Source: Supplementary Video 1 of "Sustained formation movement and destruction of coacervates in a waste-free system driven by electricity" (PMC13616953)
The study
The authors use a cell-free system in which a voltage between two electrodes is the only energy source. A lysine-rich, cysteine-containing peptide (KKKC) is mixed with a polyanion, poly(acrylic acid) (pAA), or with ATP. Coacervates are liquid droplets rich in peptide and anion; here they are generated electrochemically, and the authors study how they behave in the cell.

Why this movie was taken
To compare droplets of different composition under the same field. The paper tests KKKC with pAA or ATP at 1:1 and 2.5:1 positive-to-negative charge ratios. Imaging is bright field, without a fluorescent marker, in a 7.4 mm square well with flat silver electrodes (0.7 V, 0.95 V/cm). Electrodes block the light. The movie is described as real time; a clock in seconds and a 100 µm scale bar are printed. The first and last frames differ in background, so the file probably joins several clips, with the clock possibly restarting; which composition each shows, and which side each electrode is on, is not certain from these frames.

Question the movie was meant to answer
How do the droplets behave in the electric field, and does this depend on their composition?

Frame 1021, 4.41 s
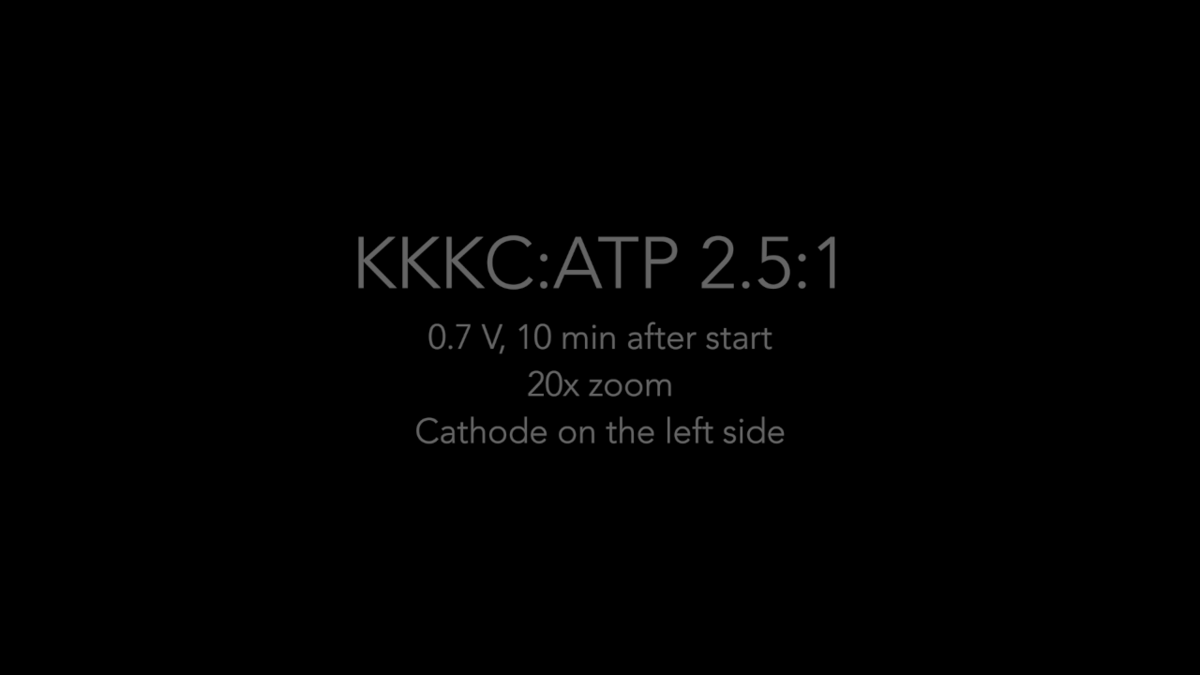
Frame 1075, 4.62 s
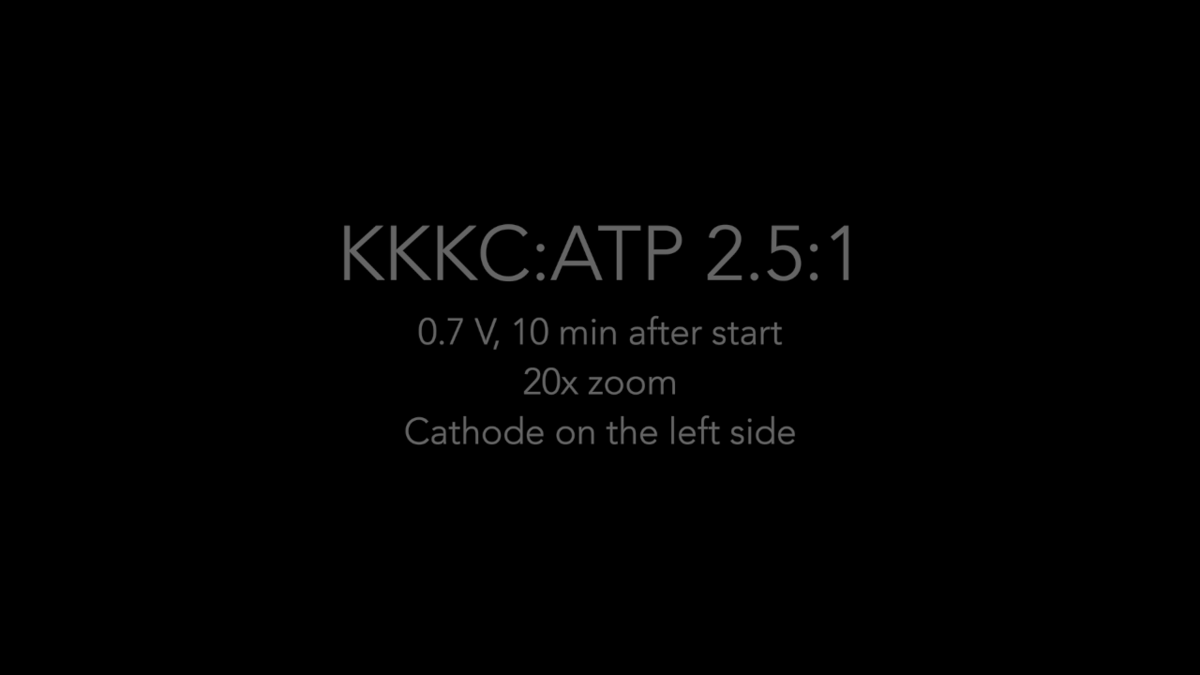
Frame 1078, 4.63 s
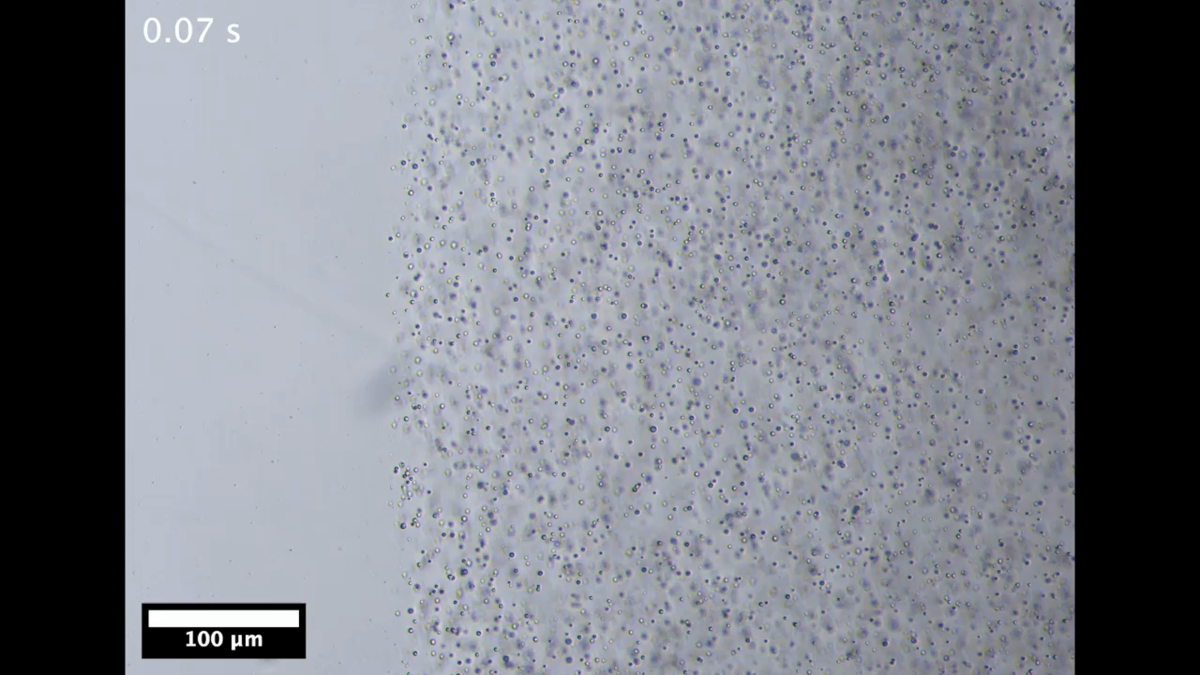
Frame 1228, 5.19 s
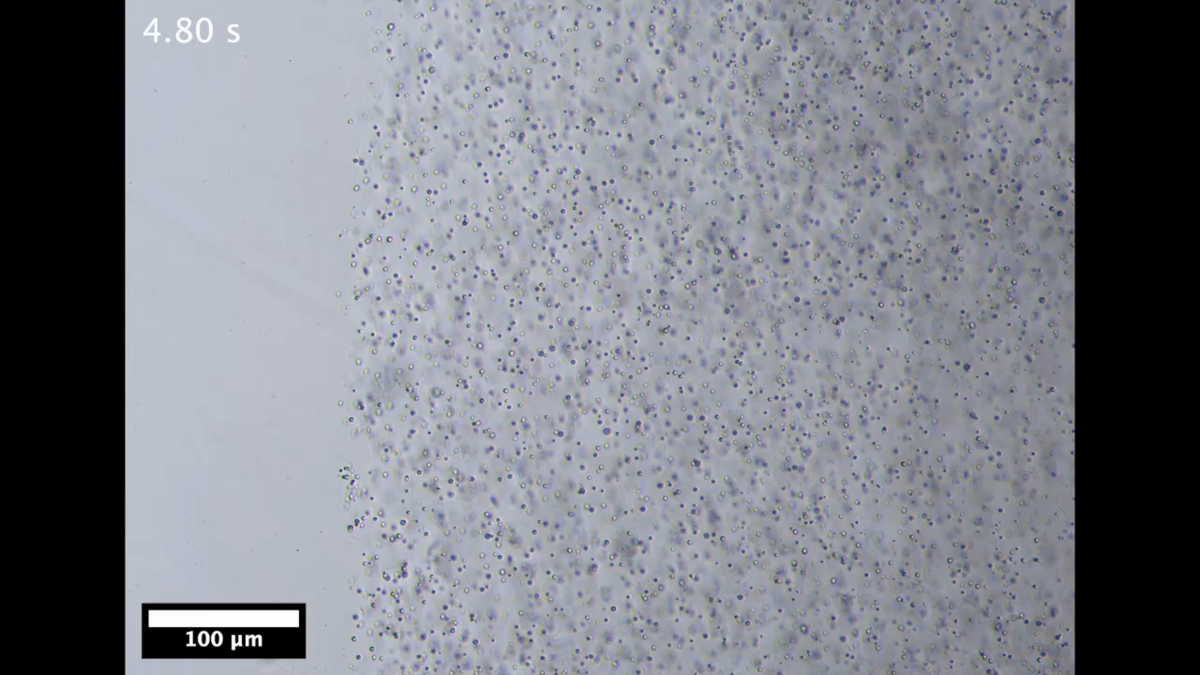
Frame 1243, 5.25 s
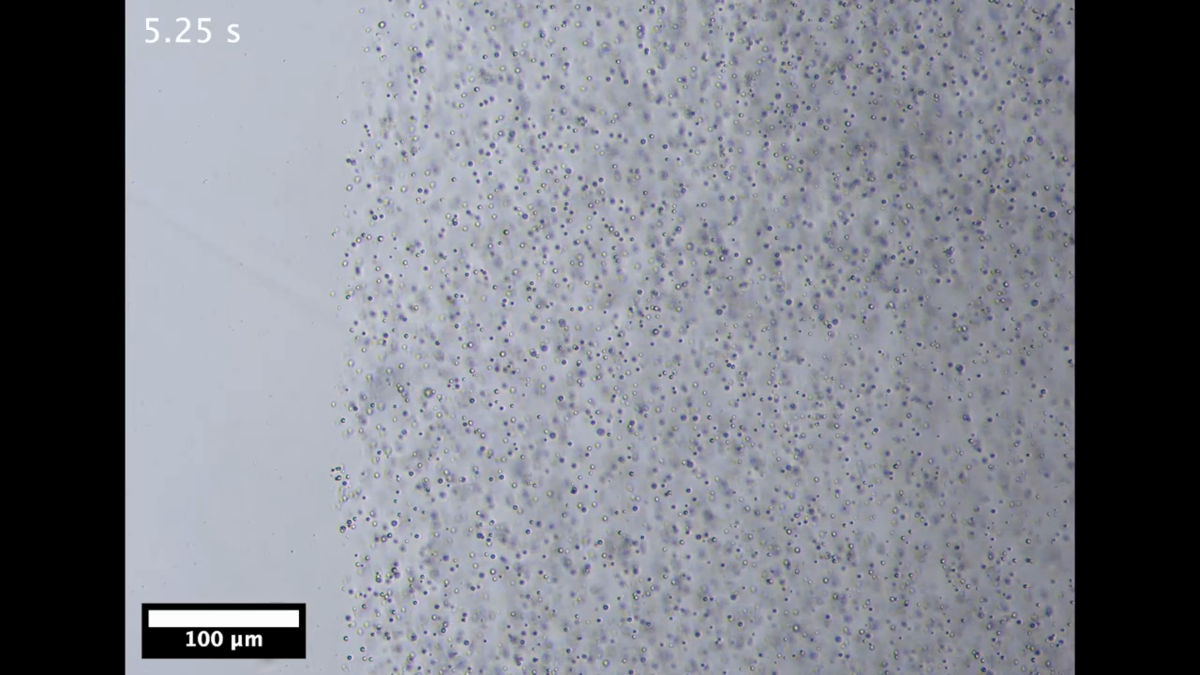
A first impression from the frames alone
Droplets and specks converge from both sides on a zone ahead of the front, a pattern like isoelectric focusing. Seen: the droplets and front move toward the cathode. Specks just ahead follow them, specks about 90 µm ahead are nearly still, and specks farther toward the cathode move back at 2-4 µm/s. Established: water or oxygen reactions can make the anode side acidic and the cathode side alkaline, and a particle carrying both amines and phosphates is more positive in acid and more negative in base. Inference: one kind of particle could be driven to the cathode on the acidic side and to the anode on the alkaline side, and collect where its net charge is zero. The field would then position the droplets as well as make them. This model does not easily fit ATP 1:1 droplets moving toward the anode beside the anode, or pAA 2.5:1 droplets still moving toward the cathode beside the cathode. Two fluid rolls meeting would look similar, and the specks may not be droplets.

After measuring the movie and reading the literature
Specks reverse direction ahead of moving droplets
In one five-second clip, tiny specks in the clear liquid ahead of an advancing front of peptide–ATP droplets move from both sides toward a line about 100 µm in front of it, more likely because two liquid currents meet there than because the particles lose their charge.

What is missing comes first: there are no neutral tracers, no depth scan and no local pH map, and this is one five-second clip without a repeat. The motion below is measured; its cause is inferred.

In the last clip, droplets of KKKC and ATP (2.5:1) advance toward the cathode as a sharp front. The first reader saw specks ahead of it converging from both sides. That is real: 22 of 23 specks more than 115 µm ahead move back toward the anode, and 52 of 52 nearer than 80 µm move toward the cathode. Velocity falls almost linearly, -0.073 per second, through zero about 100 µm ahead of the front. Simulated still or uniformly drifting specks give no such slope.

The isoelectric reading is not supported. A fixed neutral zone should brake everything approaching it. Leading droplets do slow, 49 of 70, but by only a quarter of the predicted amount, and 17 of 22 specks between front and line speed up instead. The line itself moves toward the cathode, at 3.4 µm/s by one fit and nearer 5-6 by another. Specks did not visibly pile up, though their fading late makes that test weak. All samples hold 50 mM Tris, and the authors report pH 7-8 in all experiments, against a lysine pKa near 10. Neither is a measurement beside the cathode, so a moving pH boundary stays possible.

Meeting liquid currents fit better. Faint specks and bright droplets share one continuous velocity profile whose gradient ends where the suspension begins. Convergence without sideways spreading implies vertical flow if the pattern is liquid motion. In another clip ATP 1:1 droplets cross the field obliquely, as Fig. S11 also shows. Some results do not discriminate: bright droplets outrun dim ones, as size-dependent electrophoresis would also give, direction depends on composition, and no reversal is seen in the pAA 2.5:1 clip. Diffusiophoresis is untested. What drives the flow cannot be told.

The paper attributes the motion to electrophoresis and mentions convection once. Figure 3, which shows this experiment, could not be opened. The nearest paper I opened, Agrawal 2022, notes background convection around field-driven coacervates; what is left as new is a moving line of convergence ahead of a droplet front. Convection in an open electrochemical well is ordinary. The value is a caution, for this clip: part of a droplet's speed may be carried by liquid, so charge should not be read from speed alone. Neutral beads, a depth scan and a pH dye would settle it.

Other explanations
(a) Isoelectric-type focusing / charge reversal, about 8%. For: velocity passes through zero with both signs; leading droplets do slow slightly (49 of 70). Against: slowing is 0.136 µm/s², a quarter of the 0.53 expected from a lab-fixed zone; specks approaching the line speed up; no accumulation seen (weak test). Samples hold 50 mM Tris; the authors state pH stayed 7-8 in all experiments with lysine pKa about 10; bulk pH rose about 1 unit in 21 h, in pAA with MV. These are not local pH measurements at the cathode, so a moving pH boundary is not excluded. My estimate (inference) is that dissolved O2 cannot overwhelm the buffer in 10 min.
(b) Two oppositely charged populations, about 5%. Against: sign is set by position (22/23 and 52/52), not by type.
(c) Diffusiophoresis or local field change near the cathode, about 10%. Could reverse sign and move with a chemical front; untested.
(d) Drift, focus, tracking or splicing artefact, about 2%. Opposite motions in the same frames; synthetic controls clean.

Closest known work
Nearest: PMC9372540 (Agrawal 2022; passages opened): PDDA-ATP coacervates in a DC field, speed rising with size, deviations from path put down partly to convective flows; electroosmosis argued not to dominate. Same: coacervates, DC field, background convection. New here: 22/23 and 52/52 specks converging on a moving line about 100 µm ahead of a droplet front.
PMC11053090 (van Haren 2024; passages opened): single-droplet electrophoresis with size-dependent mobility and a depth check against electroosmosis, a check I did not find reported in the source paper. No front or convergence.
PMC7070055 (passages opened): isolating the sample from electrodes prevents sample degradation in electrophoresis; an analogous caution.
Abstracts only: PMC4756681 (polylysine/DNA coacervates under field), PMC11140684 (isoelectric focusing and cathodic drift), PMC11924236 (solutal-buoyancy flows).

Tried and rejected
Lab-fixed zone: rejected. Line fully locked to the front: outside the drift interval in a check, but accelerations in a check suggest a drift nearer to it, so only weakly rejected. 'Front does not slow' (my first version): wrong, leading droplets slow slightly. Accumulation: not seen, weak test. In-plane outflow: dvy/dy about 0. Repeat in pAA 1:1: too few specks. pAA 2.5:1 patch correlation suggests slowing toward the cathode but fails on the right side; only suggestive. Script failures rerun.

